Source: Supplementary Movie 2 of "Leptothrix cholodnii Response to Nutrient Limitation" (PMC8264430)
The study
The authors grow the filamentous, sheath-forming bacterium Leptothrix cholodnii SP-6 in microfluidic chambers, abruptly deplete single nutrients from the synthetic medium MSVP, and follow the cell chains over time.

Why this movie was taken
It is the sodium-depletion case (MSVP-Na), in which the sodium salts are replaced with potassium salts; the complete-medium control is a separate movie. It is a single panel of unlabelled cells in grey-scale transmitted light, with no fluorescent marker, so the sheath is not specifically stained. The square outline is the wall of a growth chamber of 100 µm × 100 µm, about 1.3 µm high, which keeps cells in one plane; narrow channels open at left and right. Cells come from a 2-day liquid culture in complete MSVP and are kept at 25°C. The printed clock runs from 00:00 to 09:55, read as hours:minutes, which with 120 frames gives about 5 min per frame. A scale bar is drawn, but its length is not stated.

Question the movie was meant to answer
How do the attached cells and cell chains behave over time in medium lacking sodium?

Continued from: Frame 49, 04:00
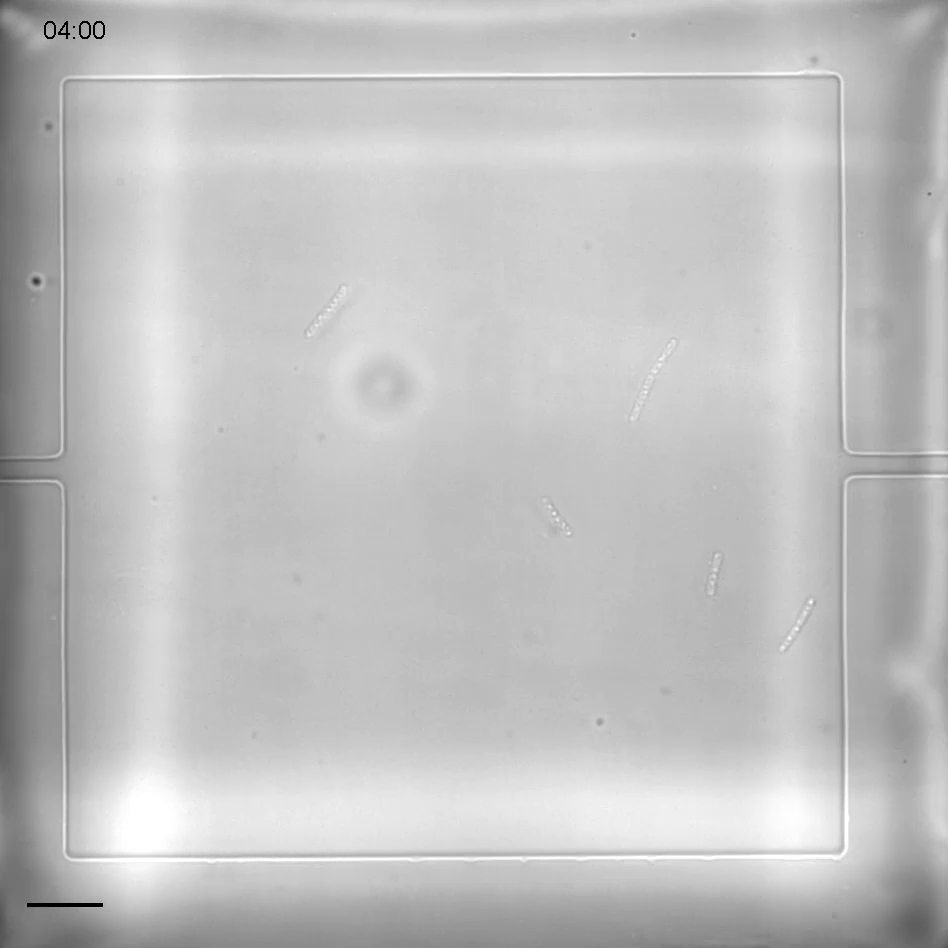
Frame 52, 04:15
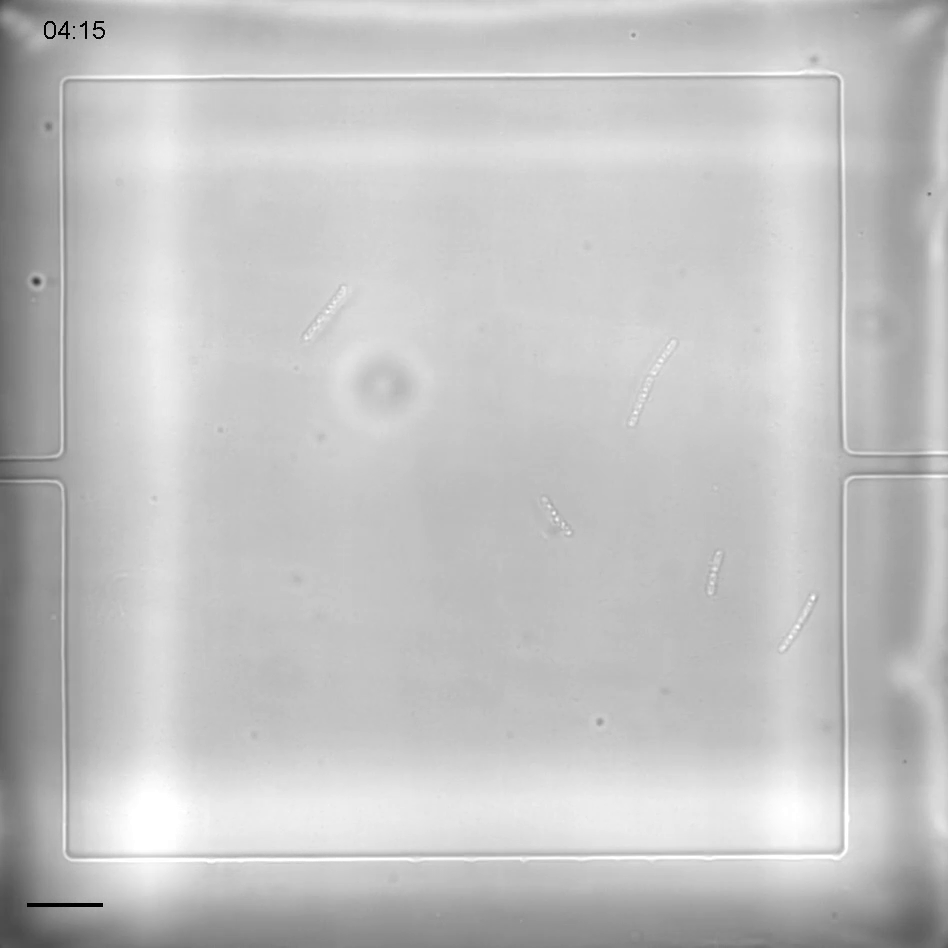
The cells keep elongating without external sodium, more than four hours in. The wall-side rod again leads, adding about 0.6 µm (roughly 8%) in 15 minutes. Its inner end holds while the other advances toward the wall and the channel mouth, and most of the gain comes in the last ten minutes. The curved chain gains about 0.5 µm (5%), at its end nearer the chamber centre, and the rod at the far end of the group also about 0.5 µm (6%). These rates are at least as high as in the previous hour, so the cells show no sign of running short of sodium, though carried-over ions remain possible.

The short rod, nearly still before, may now be joining in, with its end facing the channel about 0.2–0.3 µm further out. The central rod adds only 0.1–0.2 µm, too little to count alone, but it follows the same slow creep of its beads since 03:25. It is therefore alive and growing, just behind its neighbours. Since they share its medium, slower recovery is the likelier reason. No cell separates, detaches or lyses.

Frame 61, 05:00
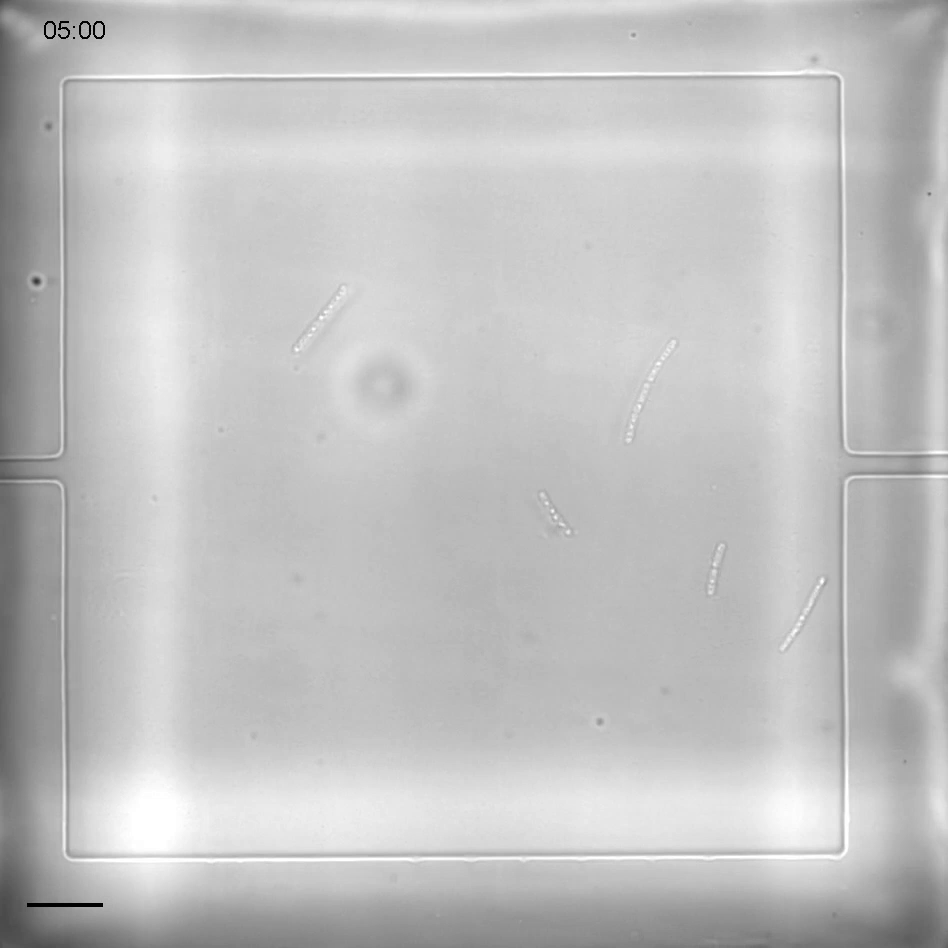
All five rods and chains are now clearly growing without external sodium, and the fast ones show no slowing at five hours. In 45 minutes the wall-side rod adds about 2.3 µm (27%), the far rod 1.9 µm (22%) and the curved chain 2.1 µm (17%). At these rates they would double in roughly 2.2, 2.6 and 3.3 hours. The short rod gains about 16%, confirming that it has joined in.

The central rod gains about 0.6 µm (10%) at its end toward the chamber centre, clearly faster than in the hour before, so it is the last to leave its lag. A spreading sodium shortage should slow cells, not bring laggards into growth, so their requirement is probably low, or potassium suffices for much of their ion balance; trace sodium remains possible.

Each still extends mainly from one end, consistent with uneven anchoring. The curved chain remains continuous as it lengthens, and no cells separate, detach or lyse.

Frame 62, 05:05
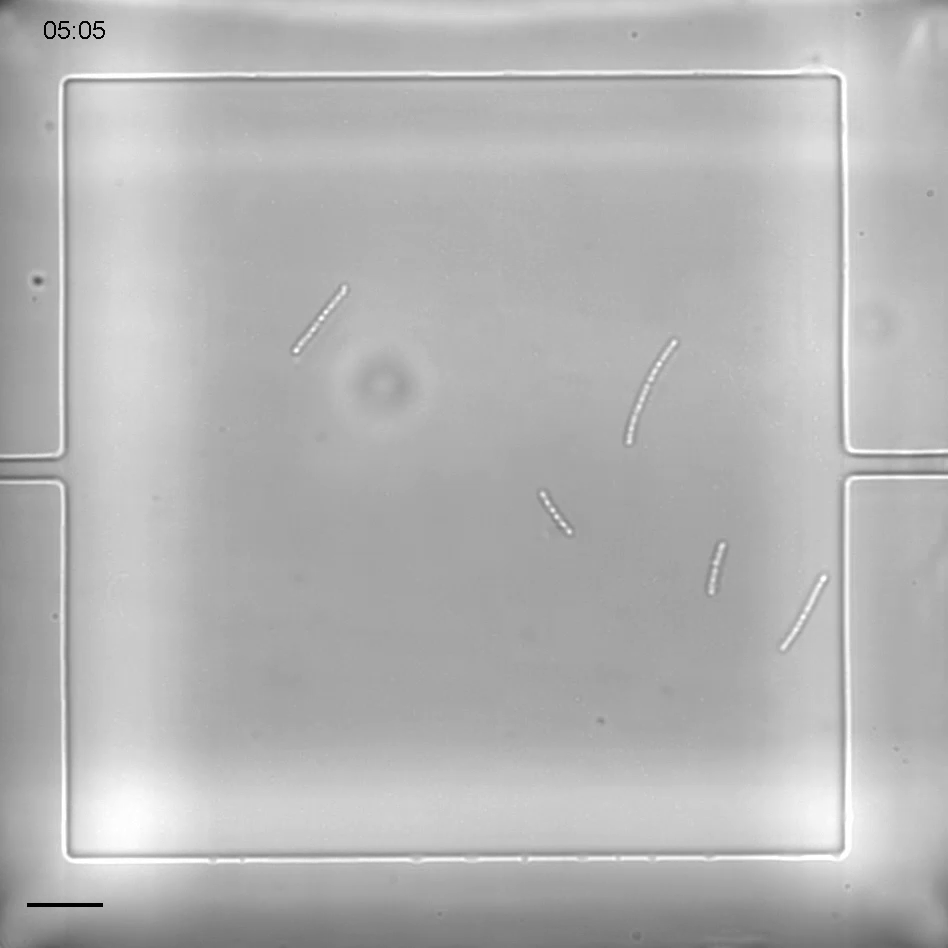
The cells show no resolvable change over these five minutes. All five rods and chains hold their places, stay continuous and show no lysis. The free ends of the wall-side rod, the far rod and the curved chain lie at most 0.1–0.3 µm further out. That fits the growth expected at their recent rates, but it is within error.

The beads now form neat single rows, but the chamber wall's edge changed too, so this is a focus shift, not granules rearranging. The better view is still useful: bead spacing remains about a micrometre in rods that have roughly doubled in length. My opening idea that the beads are simply granules carried over from the culture is therefore weakened, since a fixed set should spread apart as the cells grow. Granules are probably being made or divided during growth, although the beads' identity and any optical contribution remain uncertain without a stain.

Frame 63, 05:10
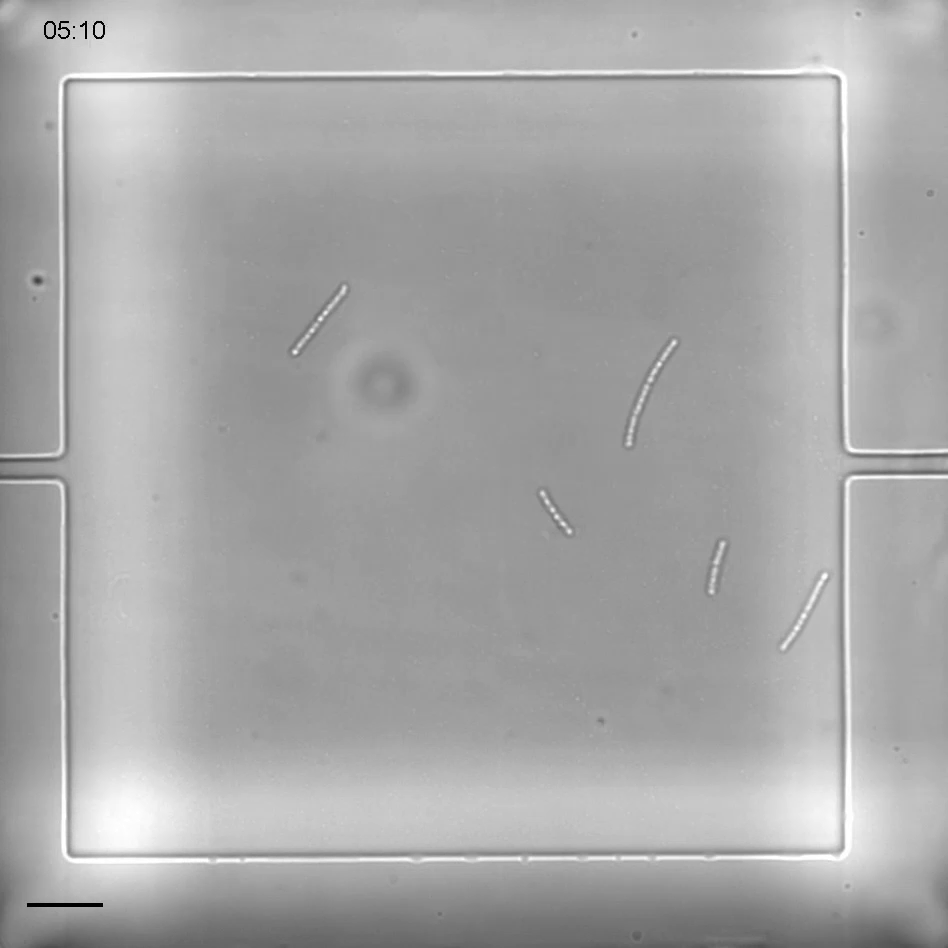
The cells are probably still elongating at their recent pace without external sodium, though five minutes only just reveals it. The curved chain, the rod at the far end of the group and the wall-side rod each reach about 0.2–0.3 µm further at their usual free ends, while their opposite ends hold. This is only about two pixels, but it matches the gain predicted from the previous hour, so it supports steady growth without showing acceleration. The short and central rods change by no more than about measurement error.

The wall-side rod is now about 11 µm long, against about 3.5 µm at the start. If its width is unchanged, any sodium it brought inside has been diluted about threefold unless it scavenges traces from the medium. Internal carry-over alone is therefore becoming a weaker explanation, and a low sodium requirement a likelier one. All five rods and chains remain in place and continuous, with no separation or lysis.

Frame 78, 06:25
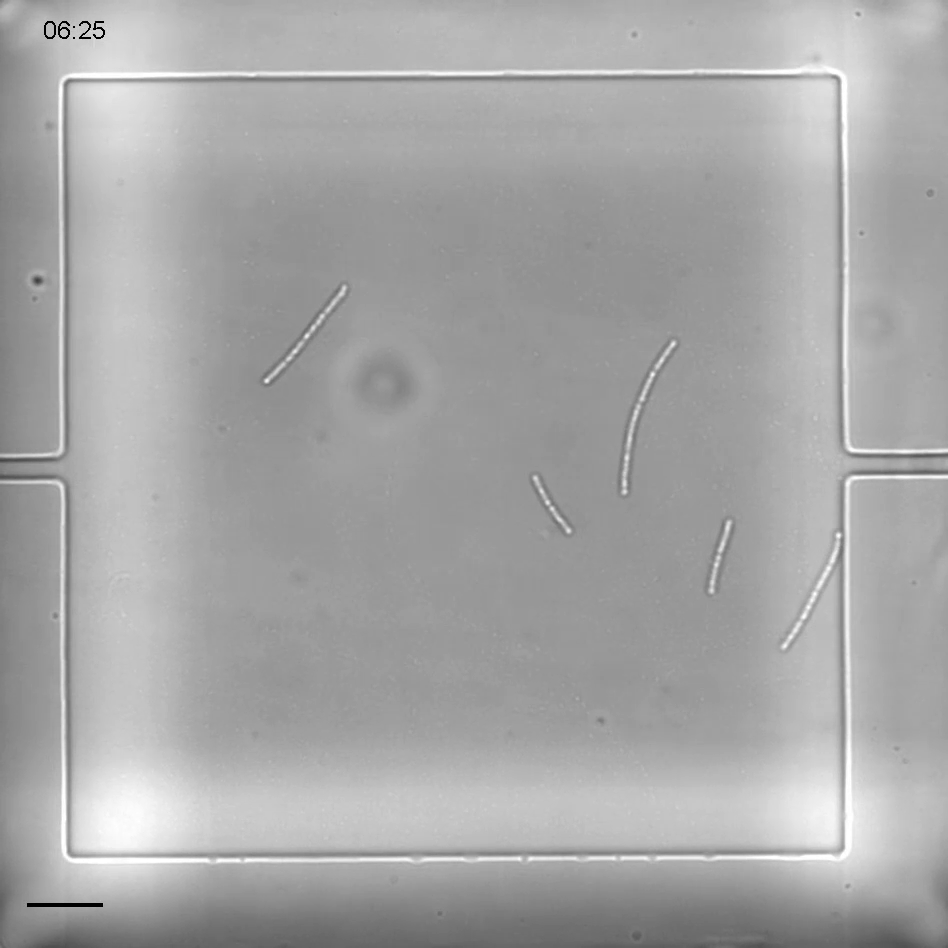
All five rods and chains are growing faster without external sodium, and the laggards are closing on the leaders. In 75 minutes the far rod and wall-side rod each gain about 5 µm (nearly 50%), the curved chain about 5.8 µm and the short rod 2.7 µm (both around 40%), and the central rod about 1.9 µm (29%). Doubling would take roughly 2.2–2.6 hours in four and 3.4 in the central rod. This convergence supports staggered recovery from lag and a low sodium requirement, though trace sodium is not excluded.

The wall-side rod's free end has now met the chamber wall and, in the last 15 minutes, deflects along it toward the channel. Its other end holds and its elongation barely slows, so growth generates enough push to bend the chain against its anchorage; the chain is flexible rather than brittle. The other chains also keep one end fixed. Gaps between beads may mark division sites, but no cells separate, detach or lyse.

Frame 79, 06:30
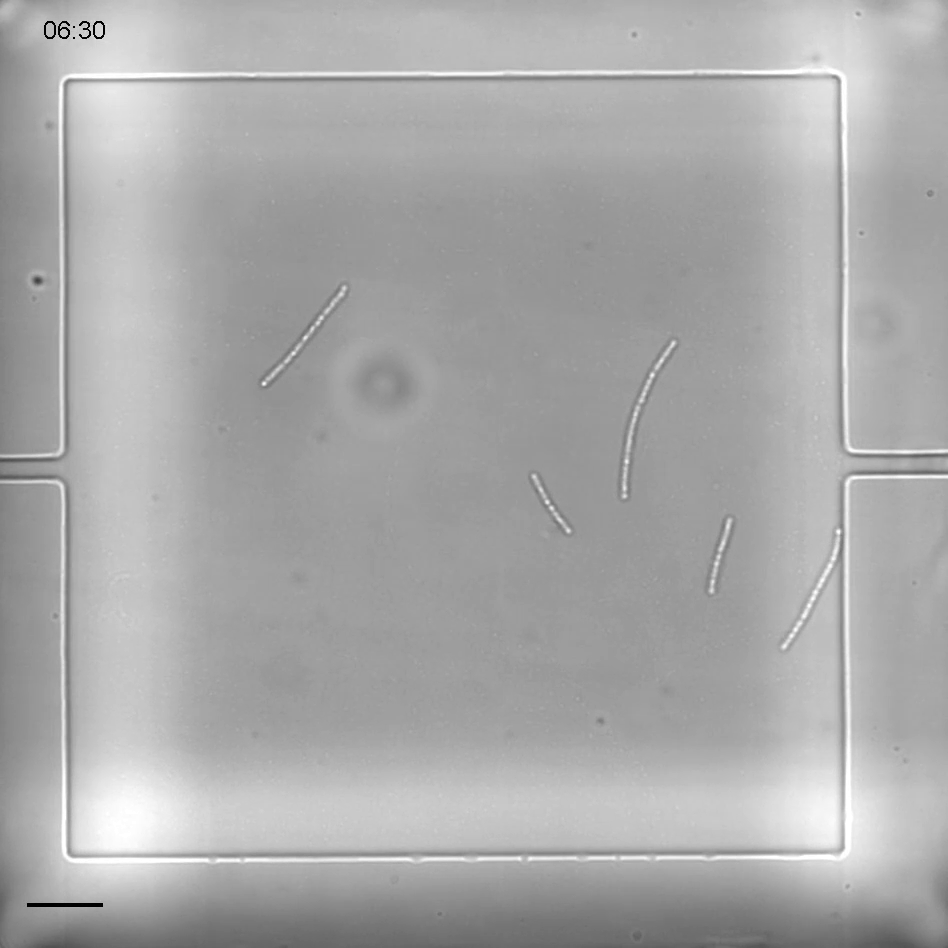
Longer chains now grow enough in five minutes to measure, still without external sodium. The curved chain, the wall-side rod and the far rod each gain about 0.4–0.6 µm (roughly 3%), close to what their recent doubling times predict. Around 05:05 their tips advanced only 0.1–0.3 µm per interval. Since that rise keeps pace with length, it fits growth by cells all along the chain: each adds a little, and the free tip carries the sum. Growth confined to the tip cell should not speed up this way.

The short and central rods reach only about 0.2–0.3 µm further, near error, as expected for shorter chains.

The wall-side rod's tip slides along the wall toward the channel while its other end holds, and the part behind it bows slightly more. It is therefore being redirected rather than stalled. No cells separate, detach or lyse.

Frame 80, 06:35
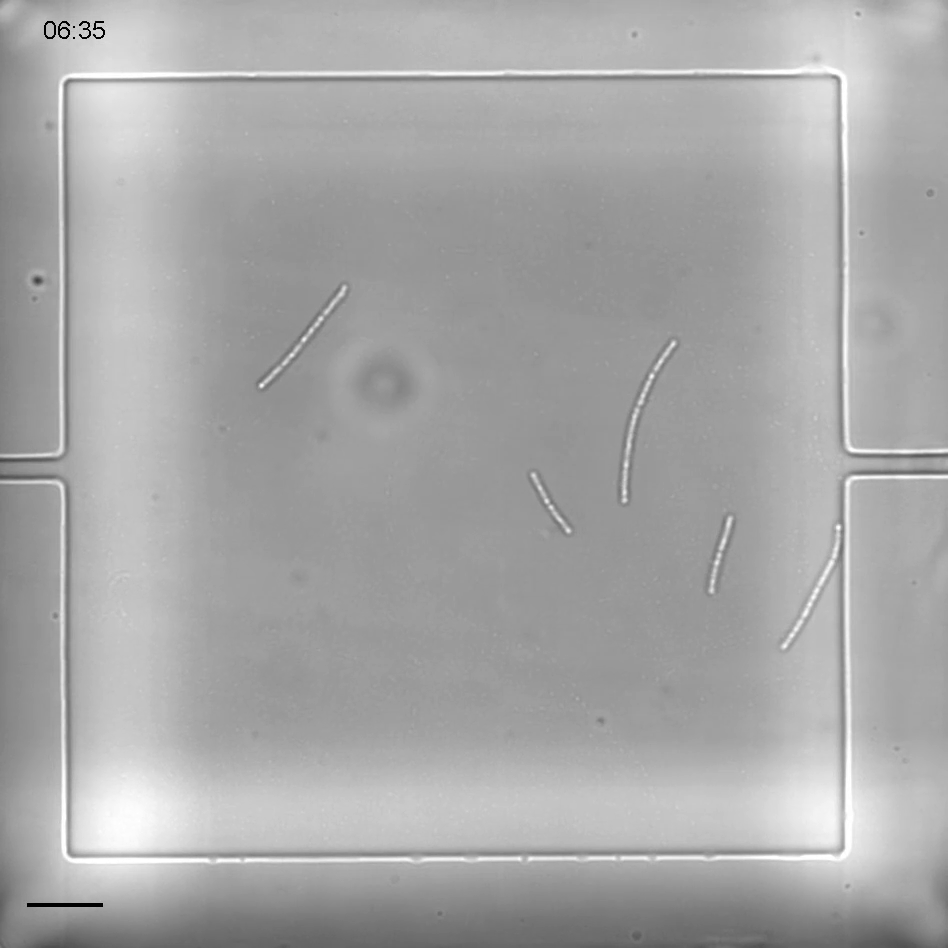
The longer chains keep growing at a similar pace without external sodium. In five minutes the wall-side chain gains about 0.6 µm, the curved chain 0.5 µm and the far one 0.4–0.5 µm, again roughly 2–4%. The short rod adds perhaps 0.2 µm and the central one about a pixel, both near error.

The far chain lies well away from the others yet grows proportionally about as fast as those clustered near the channel. Medium supply and competition between neighbours are therefore probably not limiting growth, although five minutes is a short test.

The wall-side chain's tip again slides along the wall toward the channel while its opposite end holds, so the wall steers it without detectably slowing it. Its bend lies close behind the tip, perhaps because the joints between cells flex more easily than the cells, but the junctions cannot be seen. No cells separate, detach or lyse.

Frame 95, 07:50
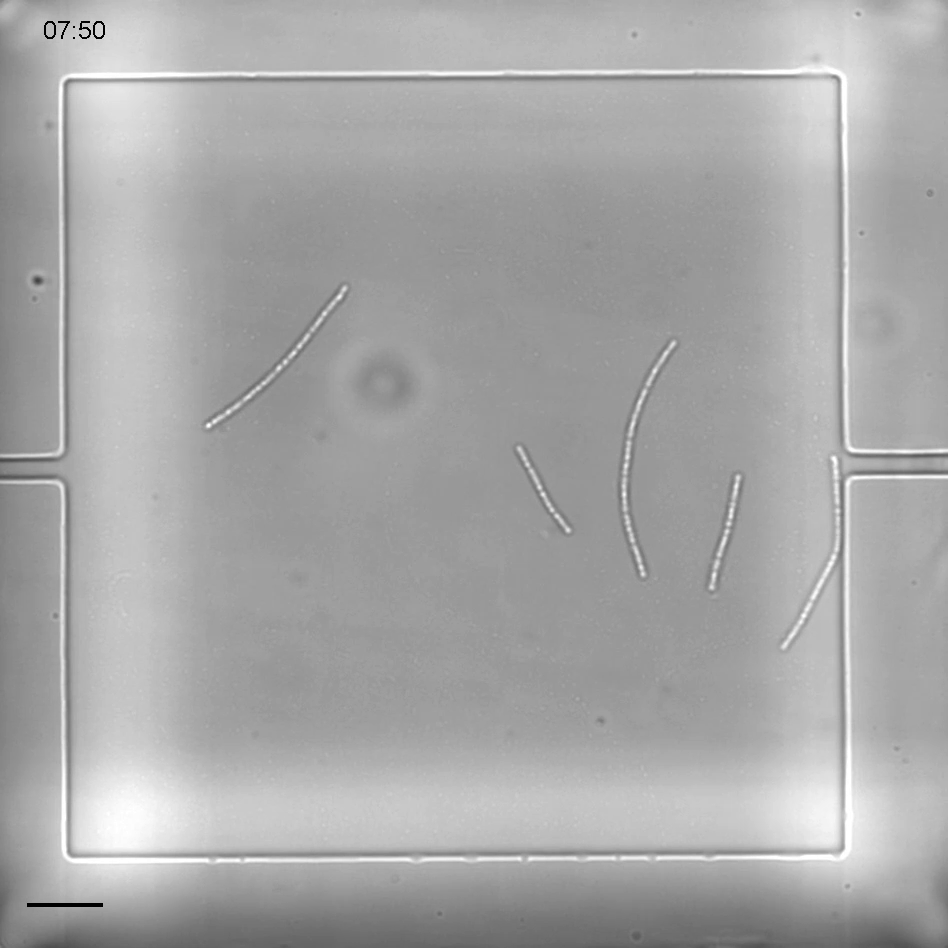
All five chains keep growing without external sodium, and their rates have almost converged. In 75 minutes the far and wall-side chains each gain about 9 µm (just over 50%), the curved chain about 10 µm (45%), the short one 4.8 µm (48%) and the central one 3.7 µm (about 42%). They would now double in roughly 2–2.5 hours, so the central laggard has nearly caught up. Near-equal rates nearly eight hours in further favour a low sodium requirement. Beads move faster the nearer they lie to the free tip, almost in proportion, so cells all along each chain contribute to its growth.

The wall-side chain's tip slides along the wall and reaches across the channel mouth, without entering it. Its bend stays where the chain meets the wall while beads travel past that point, so wall contact probably sets the bend, not one flexible joint as I suggested. The far chain becomes curved as it lengthens, perhaps through drag or patchy adhesion of its free part.

The short chain's anchored end begins to slip. From about 06:45 its intact end bead creeps about 0.5 µm toward the free tip, leaving a faint remnant at the old position, perhaps vacated sheath. No cells separate or detach.

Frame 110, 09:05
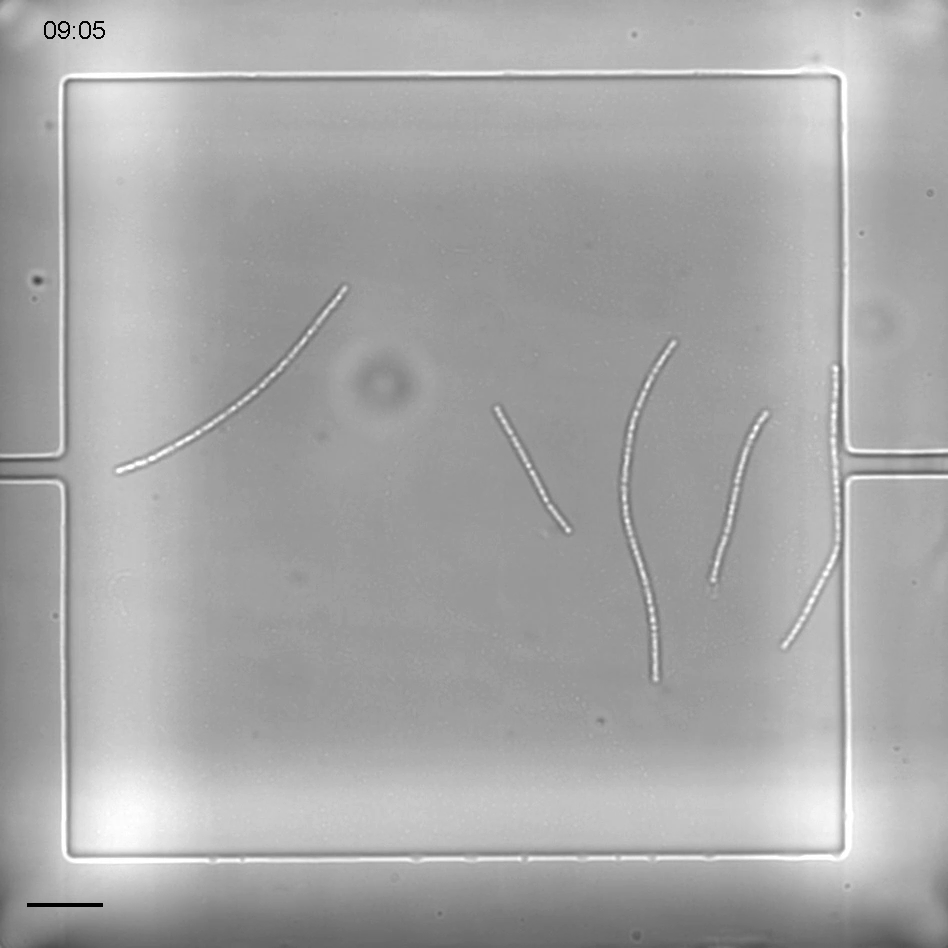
All five chains keep growing without external sodium, and the laggards have caught up: in 75 minutes each lengthens by roughly 42–55%, doubling in about 2–2.5 hours. The far and curved chains each add about 13 µm, the wall-side chain 11 µm, the short one 8 µm and the central one 6 µm. A low sodium requirement remains the likeliest explanation.

The short chain's formerly anchored end slides on toward its free tip by another micrometre, stopping at about 08:40. Its end bead stays bright and moves smoothly, so the terminal cell has not lysed. It vacates a faint, straight-sided remnant about 1.5 µm long, probably empty sheath still stuck to the surface, though unstained this is not proven. Leptothrix ochracea likewise leaves empty sheath behind as it grows [PMC3060100]. Slippage in one chain does not suggest sodium starvation.

The curved chain becomes S-shaped, but its older bends stay in place while beads travel along them toward the tip. Secreted fibrils or sheath probably resist sideways movement, so cells slide along a path set by the tip. The wall-side tip passes the channel mouth without entering.

